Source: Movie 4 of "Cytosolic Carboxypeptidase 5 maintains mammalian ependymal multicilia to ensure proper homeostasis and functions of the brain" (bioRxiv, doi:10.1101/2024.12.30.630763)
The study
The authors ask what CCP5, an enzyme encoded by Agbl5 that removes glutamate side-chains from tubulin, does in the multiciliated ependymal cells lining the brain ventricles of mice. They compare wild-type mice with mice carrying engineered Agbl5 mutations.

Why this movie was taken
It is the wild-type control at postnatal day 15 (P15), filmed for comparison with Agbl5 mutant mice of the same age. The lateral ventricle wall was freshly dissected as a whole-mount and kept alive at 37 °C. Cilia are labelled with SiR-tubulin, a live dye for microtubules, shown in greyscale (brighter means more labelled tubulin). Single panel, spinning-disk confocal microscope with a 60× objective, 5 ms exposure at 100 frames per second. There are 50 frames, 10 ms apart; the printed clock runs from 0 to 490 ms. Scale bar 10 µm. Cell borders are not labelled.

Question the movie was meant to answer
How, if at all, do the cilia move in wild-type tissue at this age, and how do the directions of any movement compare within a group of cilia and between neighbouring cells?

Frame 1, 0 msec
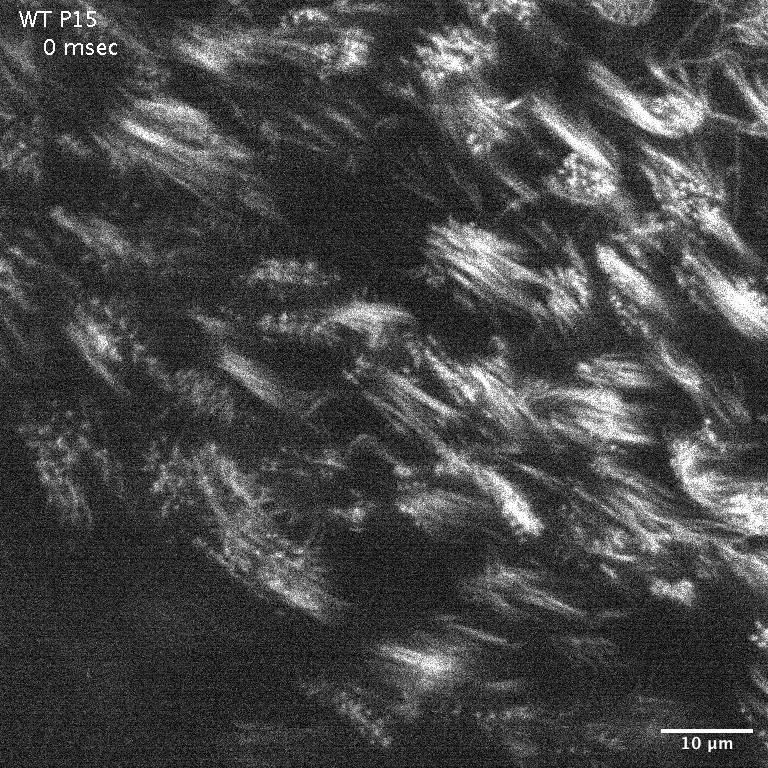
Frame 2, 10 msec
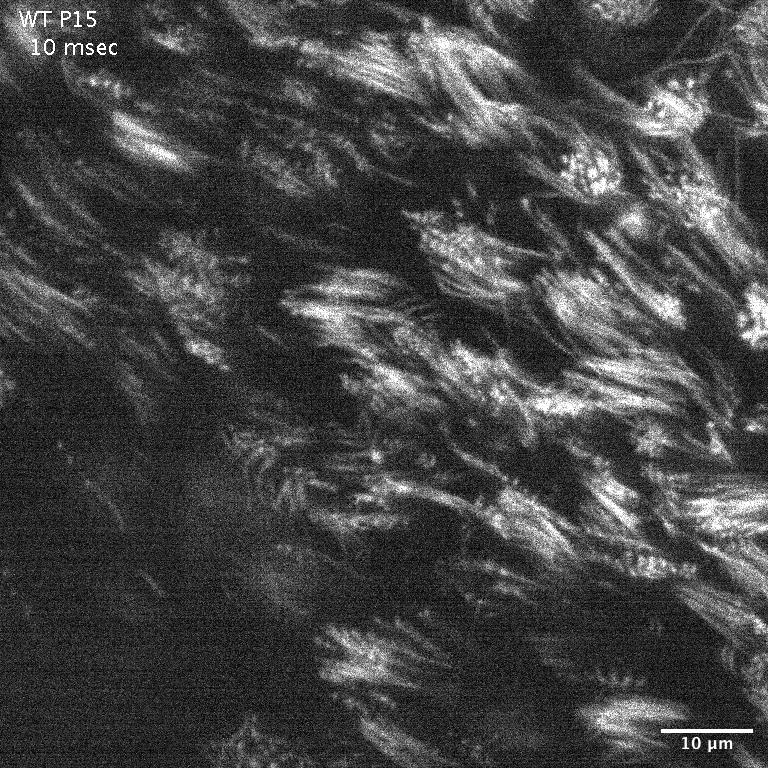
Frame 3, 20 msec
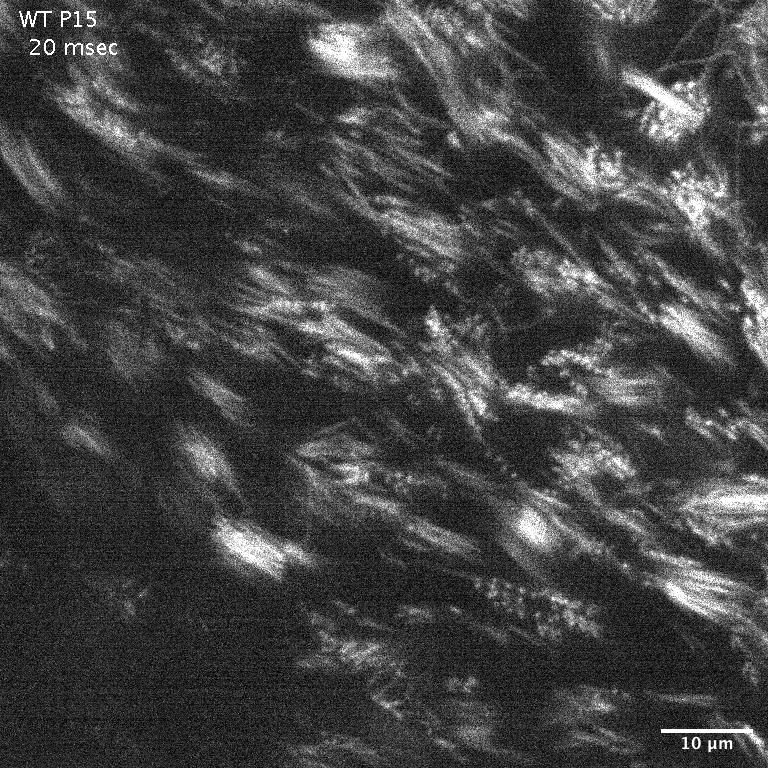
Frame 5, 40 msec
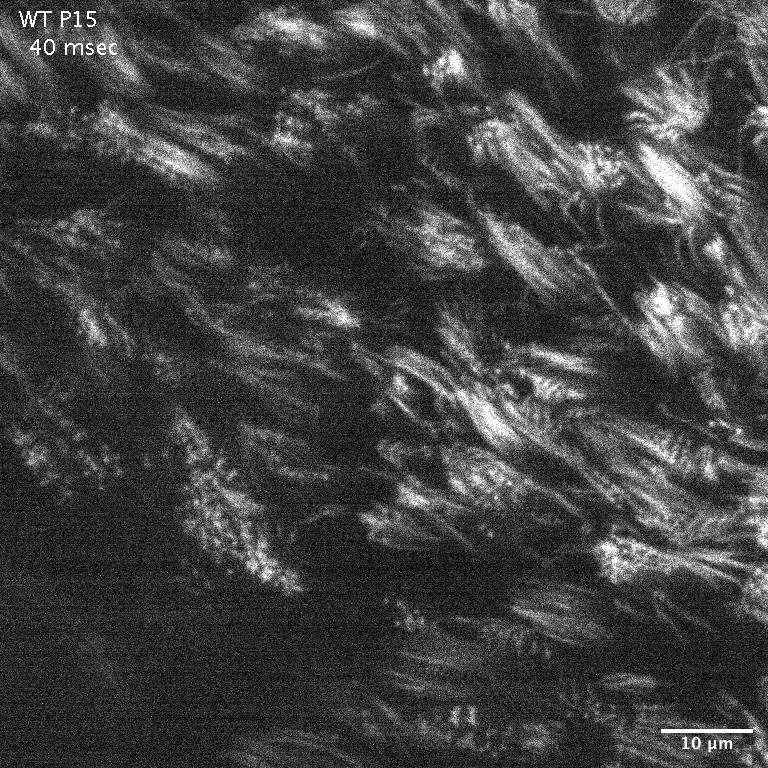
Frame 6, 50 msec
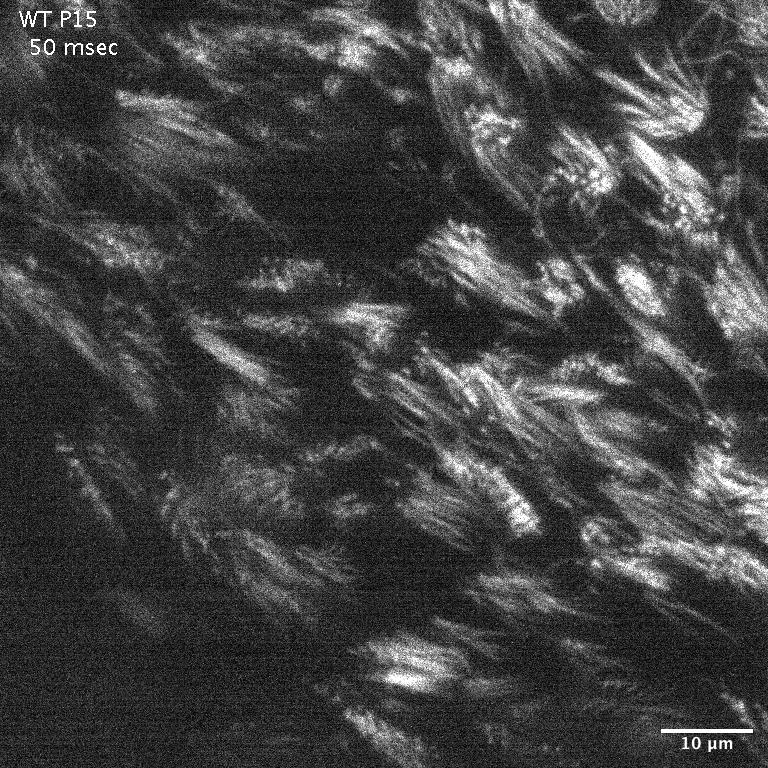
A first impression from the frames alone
Two neighbouring tufts stay in step for about eleven beats. Seen: the crescent and the far-left tuft repeatedly turn into fields of dots in the same frames (0, 40, 90, 130, 180, 220, 400, 440 and 490 ms, and about 350-360 ms). The recurrences fit about 44-45 ms per beat with no visible slip. Inference: if slip over the record stays under one 10 ms frame, their periods differ by less than about 2%, whereas tufts across the field differ by tens of percent. The pair is therefore probably locked, through fluid or shared tissue mechanics, or intrinsically almost identical. The notes said locking could only be local and left it untested. Alternative: both bundles belong to one large ciliary patch.

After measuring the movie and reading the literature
Two nearby cilia tufts beat in step
In a half-second film of a young mouse's brain-ventricle lining, one pair of cilia tufts about 16 micrometres apart beat at nearly the same rate and in step for about eleven beats, but the film is too short to tell whether they are coupled or merely happen to match.

The test that would decide this, a longer record with cell borders, cannot be run on 0.49 s of film. What follows concerns one pair in one movie.

Ependymal tufts sweep through a thin optical slice, and a bundle seen end-on looks like dots, so dot frames mark a fixed point in the beat. The reader saw a crescent-shaped bundle and a smaller one at the left edge become dots together. That is real: both do so in frames 1, 5, 10, 14, 19, 23, 27/28, 32, 41, 45 and 50, more weakly at 36. A blob score gives r = 0.81 at zero lag and about -0.1 one frame away; fitted frequencies are 22.45 and 22.40 Hz. It is not a stage or camera effect, because nearby tufts in the same frames run in antiphase or at 21.6 Hz.

Whether the tufts are locked is another matter. Other phase measures show a slip of 0.2-0.7 rad in 290 ms, or a frequency difference of 0.4-0.7 Hz. The film cannot exclude a 0.3 Hz difference in any case. The reader compared the pair with tufts that differ by tens of percent, but frequency falls smoothly across the field and neighbours differ by about 1 Hz.

Against chance, the evidence is mixed. The pair is the tightest of 822 nearby tile pairs. Shifting real traces by up to a beat produces a field maximum this high in 4.2% of trials, but a pair above r = 0.75 in 94% of them. Nearby frequency differences show no sharp pile-up at zero, so locking is not widespread here. All nine pairs above 0.75 belong to this one group. Neither testable other movie has such a pair: mutant P15 0 of 641, wild-type P45 0 of 875. The P45 mutant movies have almost no rhythmic tiles. The finding therefore says nothing about CCP5.

One shared cell is unlikely given the paper's mean patch size (Fig 7O,P), but borders are unlabelled.

The paper speaks of synchronous beating but measures direction and frequency; I found no phase analysis. Local coherence within frequency patches is known in zebrafish nose and brain (PMC9940908), and fluid locking in Volvox (PMC4113993). I take this as well-matched neighbours (0.6) rather than locked ones (0.27): a possible mouse example of a known kind.

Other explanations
1. Independent tufts that happen to match (0.6). For: neighbours have similar frequencies; with a 0.7 Hz spread 3.6% of pairs would give r>0.75; a pair that good is common in surrogates; no pile-up at zero difference; measurable slip. Against: this pair's tightness is at the 4% level or rarer.
2. Phase-locked cells, standing at any offset (0.27). With lags of +/-2 frames allowed, 12 of 822 nearby pairs exceed 0.75, 9 of them this group, so locking is not common at this spacing.
3. One cell or patch (about 0.1). For: no border label, and dots between the tufts at frames 1, 10 and 19. Against: apical area about 200 µm2 with the basal-body patch about 0.2 of it (Fig 7O,P) implies a patch about 7 µm wide, against a 16 µm separation and a 23 µm crescent (inference from means). The gap peaks about a frame later.
4. Crest of a travelling wave: compatible with 1 or 2; not separable.
5. Vibration, camera or aliasing artefact: rejected, since neighbours in the same frames are in antiphase or at other frequencies and 22.4 Hz is below the 50 Hz limit.
6. A drive shared by the whole field: rejected, median r about 0 at 28-90 µm.

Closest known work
Nearest, opened: PMC9940908 (Ringers 2023): frequency patches, local-only coherence and metachronal waves in zebrafish nose and adult brain tela choroida. Same: locally coherent beating within a field of varied frequency. Differs: zebrafish, whole-tissue statistics, viscosity tests. Left as new: one mouse lateral-ventricle example, without proof of locking.
PMC4113993 (Brumley 2014; opened): fluid alone locks Volvox flagella differing by up to 10% when close; drift at spacings of about two flagellar lengths or more. A candidate mechanism, not tested here.
PMC9680496 (review; opened): metachronal coordination; cites Pellicciotta 2020 PNAS on hydrodynamic entrainment of mouse brain cilia, which I did not find in the search and could not read.
PMC7790191 (opened): ependymal cilia alignment to flow, about direction rather than phase.
PMC10556628: abstract only, synchronisation model.

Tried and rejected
Mean intensity as phase signal: noisy. Wide crescent box: 21.5 Hz because it included neighbouring tufts; the tight box gave 22.4 Hz. Same-frequency neighbours as proof of locking: 28% within 0.45 Hz at 12-15 µm in wild type and 25% in the mutant, and no pile-up at zero. Phase-randomised surrogates alone: too favourable, because they drop shared amplitude drift; P rises from 0.002 to 0.042. Field maximum against P95 in a check (0.88 against 0.85) was in between. Beat-to-beat jitter correlation was not attempted: 11 beats at 10 ms cannot resolve it. Checks ended in script errors; numbers from a check were printed before the error.

